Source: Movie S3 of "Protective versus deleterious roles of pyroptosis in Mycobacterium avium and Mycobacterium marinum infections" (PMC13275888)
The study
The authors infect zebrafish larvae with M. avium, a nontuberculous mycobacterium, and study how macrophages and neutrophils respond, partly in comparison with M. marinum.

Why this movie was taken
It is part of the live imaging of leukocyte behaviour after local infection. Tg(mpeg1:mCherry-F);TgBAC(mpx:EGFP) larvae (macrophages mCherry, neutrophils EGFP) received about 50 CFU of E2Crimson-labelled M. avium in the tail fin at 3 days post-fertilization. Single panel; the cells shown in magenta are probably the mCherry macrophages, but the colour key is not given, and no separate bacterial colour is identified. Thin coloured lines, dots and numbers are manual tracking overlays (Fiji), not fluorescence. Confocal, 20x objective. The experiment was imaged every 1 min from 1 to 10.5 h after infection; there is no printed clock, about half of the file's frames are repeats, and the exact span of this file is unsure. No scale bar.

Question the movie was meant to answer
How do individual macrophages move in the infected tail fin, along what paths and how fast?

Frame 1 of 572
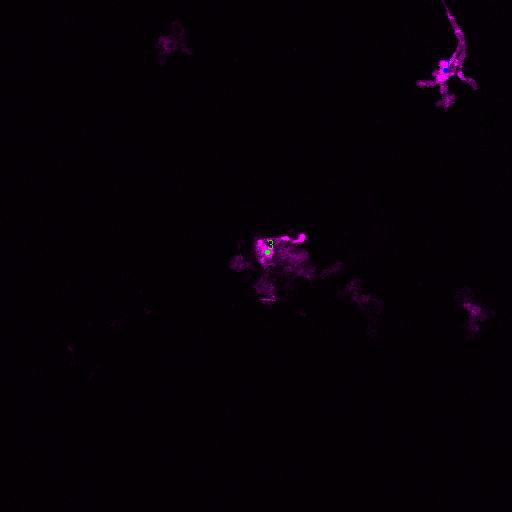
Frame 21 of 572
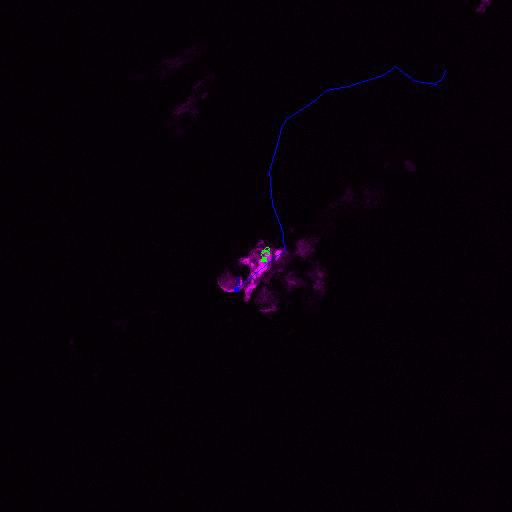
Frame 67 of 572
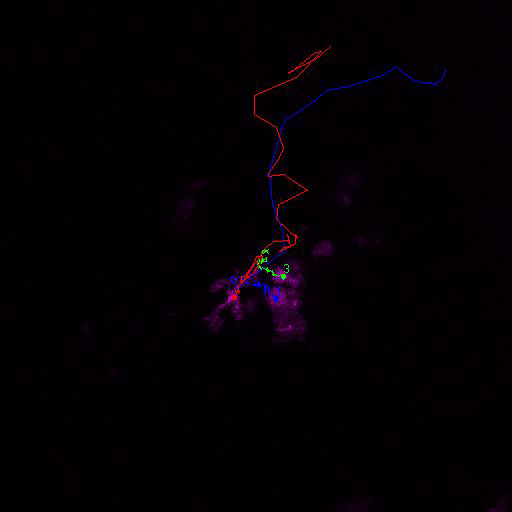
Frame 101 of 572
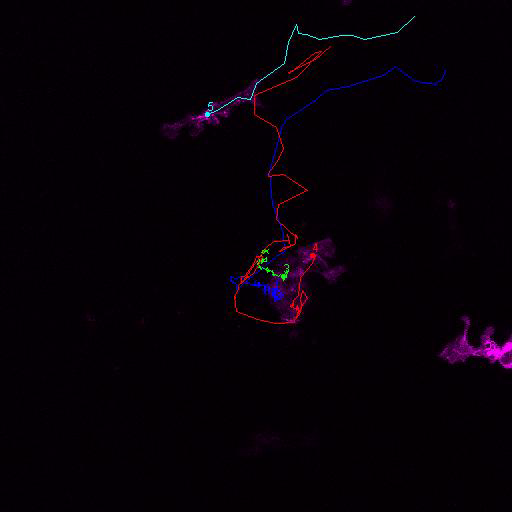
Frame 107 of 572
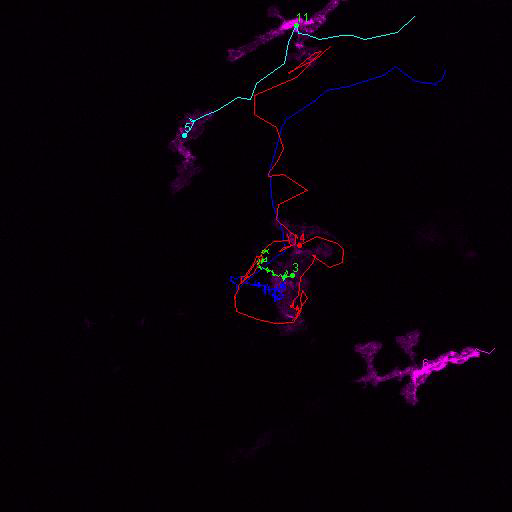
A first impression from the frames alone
Macrophages dim with time spent in the imaged field, while newcomers stay bright. Seen: the first recruit is bright at frames 1-33 and weak by 49. Cell 4 is bright at 33 and faint by 67. Cell 6 is brilliant at 107 and weaker by 147. Cell 10 drops between 294 and 310, and cell 16 drops between 427 and 457. Cells entering late, such as 16, can still be as bright as cells at the start, so laser power and focus have not failed globally. Inference: each cell carries a dwell clock, most simply photobleaching of mCherry that only affects cells inside the field. Alternatives are stretching of the membrane label over a larger surface, a depth change, or mpeg1 reporter loss after contact with infection. This matters because fading at the focus could be read as lytic death, the study's main theme. Cells 5 and 9 enter already dim, so they may be deeper, low expressers or returning cells that were exposed before.

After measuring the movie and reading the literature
Filmed macrophages fade, most likely from laser bleaching
In one infected fish larva, all seven red-labelled macrophages that could be measured lost brightness while being filmed, away from the infection focus, and a neutrophil lost its faint red signal while keeping its green one, which points to dye bleaching rather than cell death.

In the one larva shown, macrophages do fade while they are filmed, and photobleaching is the best explanation, but it is not proven and is not a uniform clock.

What could not be tested comes first. There is no mock-injected movie, no depth stack and no image of unexposed fin. No cell could be followed out of the field and back. Movies S1, S2 and S4 come from the same larva, so there is no independent repeat.

After masking the tracking lines, seven macrophages had a clean window away from the infection focus. All seven of seven fell in projected brightness, five of them by 1 to 2% per minute. Cell 5 lost over 60% in 50 minutes before joining the focus, without growing in area; cell 6 lost signal while spreading. Contact with the focus is therefore not needed, although prior infection of each cell was not checked.

The most telling control is a single neutrophil followed for 88 minutes. Its faint red signal fell 1.44% per minute while its own green signal rose slightly and its area did not change. Sinking deeper, stretching or leaking should have dimmed both colours. All three neutrophil tracks longer than an hour kept or gained green. Bright macrophages still entered after seven hours, so the laser had not simply failed.

Several measurements go the other way. Cell 7 did not fall in its eight clean frames. Cells 6 and 16 flatten in their later windows by integrated signal. Cells 5 and 16 fade at different rates. Red signal at the focus is almost flat after about frame 170, and a faint round object nearby stays constant for 160 minutes. Nine of 24 neutrophil tracks slope down in green, some as steeply as macrophages do in red, so short windows are weak evidence. A non-bleaching floor from autofluorescence, bacterial dye or fresh protein could explain the plateaus; this is inference.

Newcomers are not uniformly bright: several, including cells 5, 7, 9, 12 and 13, start dim.

The text searched, Figs 1-3 and the supplement text do not mention or plot this; the images of Figs S2 and S3 could not be opened. Time-lapse bleaching is textbook (PMC7871415). Infection-linked mpeg1 loss is known over days (PMC4596833), too slow for this.

What remains is a caution: late red tracks are less certain, and loss of red alone should not be scored as lysis. The paper's Methods use TUNEL and DRAQ7 for death.

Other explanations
1. Depth change or focus drift (about 6% as main cause; likely adds to scatter, e.g. cells 10 and 9). For: unequal rates, short-track EGFP noise. Against: red falls while green holds in the same neutrophil (n=1); S1/S2 registration is constant. Specks below the focus brighten (8.6→18.7), but their identity is unknown and growth or movement could hide fading.

2. Stretching of membrane label (about 3%). Against: integrated signal falls at flat area (cell 5) and rising area (cell 6). 8-bit black-level clipping could exaggerate loss in spread cells.

3. mpeg1 reporter shutdown by infection (about 2%). PMC4596833 reports it in infected cells, as early as 3 days. Against: 7 of 7 fade away from the focus within tens of minutes. Whether each was already carrying bacteria was not tested, since S3 has no separate bacterial colour.

4. Lytic death or leakage (about 1%). Against: cells keep crawling with protrusions. The last focus EGFP signal instead vanishes abruptly, about 108 at frame 505 to 1 at 537; cause unknown.

5. Global laser decline: not sufficient, because bright macrophages enter late.

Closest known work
PMC7871415 (opened), nearest: photobleaching decay in time-lapse is widely known and is corrected from whole-stack intensity. Same: gradual loss with exposure. Differs: here cells enter and leave, so one whole-frame correction would not fit.

PMC4596833 (opened): mpeg1 reporter attenuation in mycobacteria-infected zebrafish macrophages over days; also notes less photobleaching with stronger reporters. Same: reporter and risk of losing cells from view. Differs: infection-linked and much slower.

PMC13034455, PMC8775990 (not opened; abstracts): mCherry bleaching mechanisms.

Left as new: only a caution for this movie. Searches for bleaching as a residence marker gave no direct match.

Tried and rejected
First automatic tracks jumped between touching cells (15→16, 4/6, focus merges); re-seeded and checked on crops, with 15c and 4exit discarded as swapped. Cells 11 and 12 rejected for edge exit; 13, 15a, 15b and A for too few clean frames; cell 7 too short. S2 as an overlay-free check of cell 10 failed because the cell leaves the crop. Matching cell 4's exit to cell 7's entry could not be made certain. My earlier reading of faint red in neutrophils as plain optical bleed-through was dropped: in one neutrophil it fades while EGFP rises, so at least part is a bleachable red signal. Backward tracing of the resident round object before frame 411 was not used because it overlaps neutrophils.

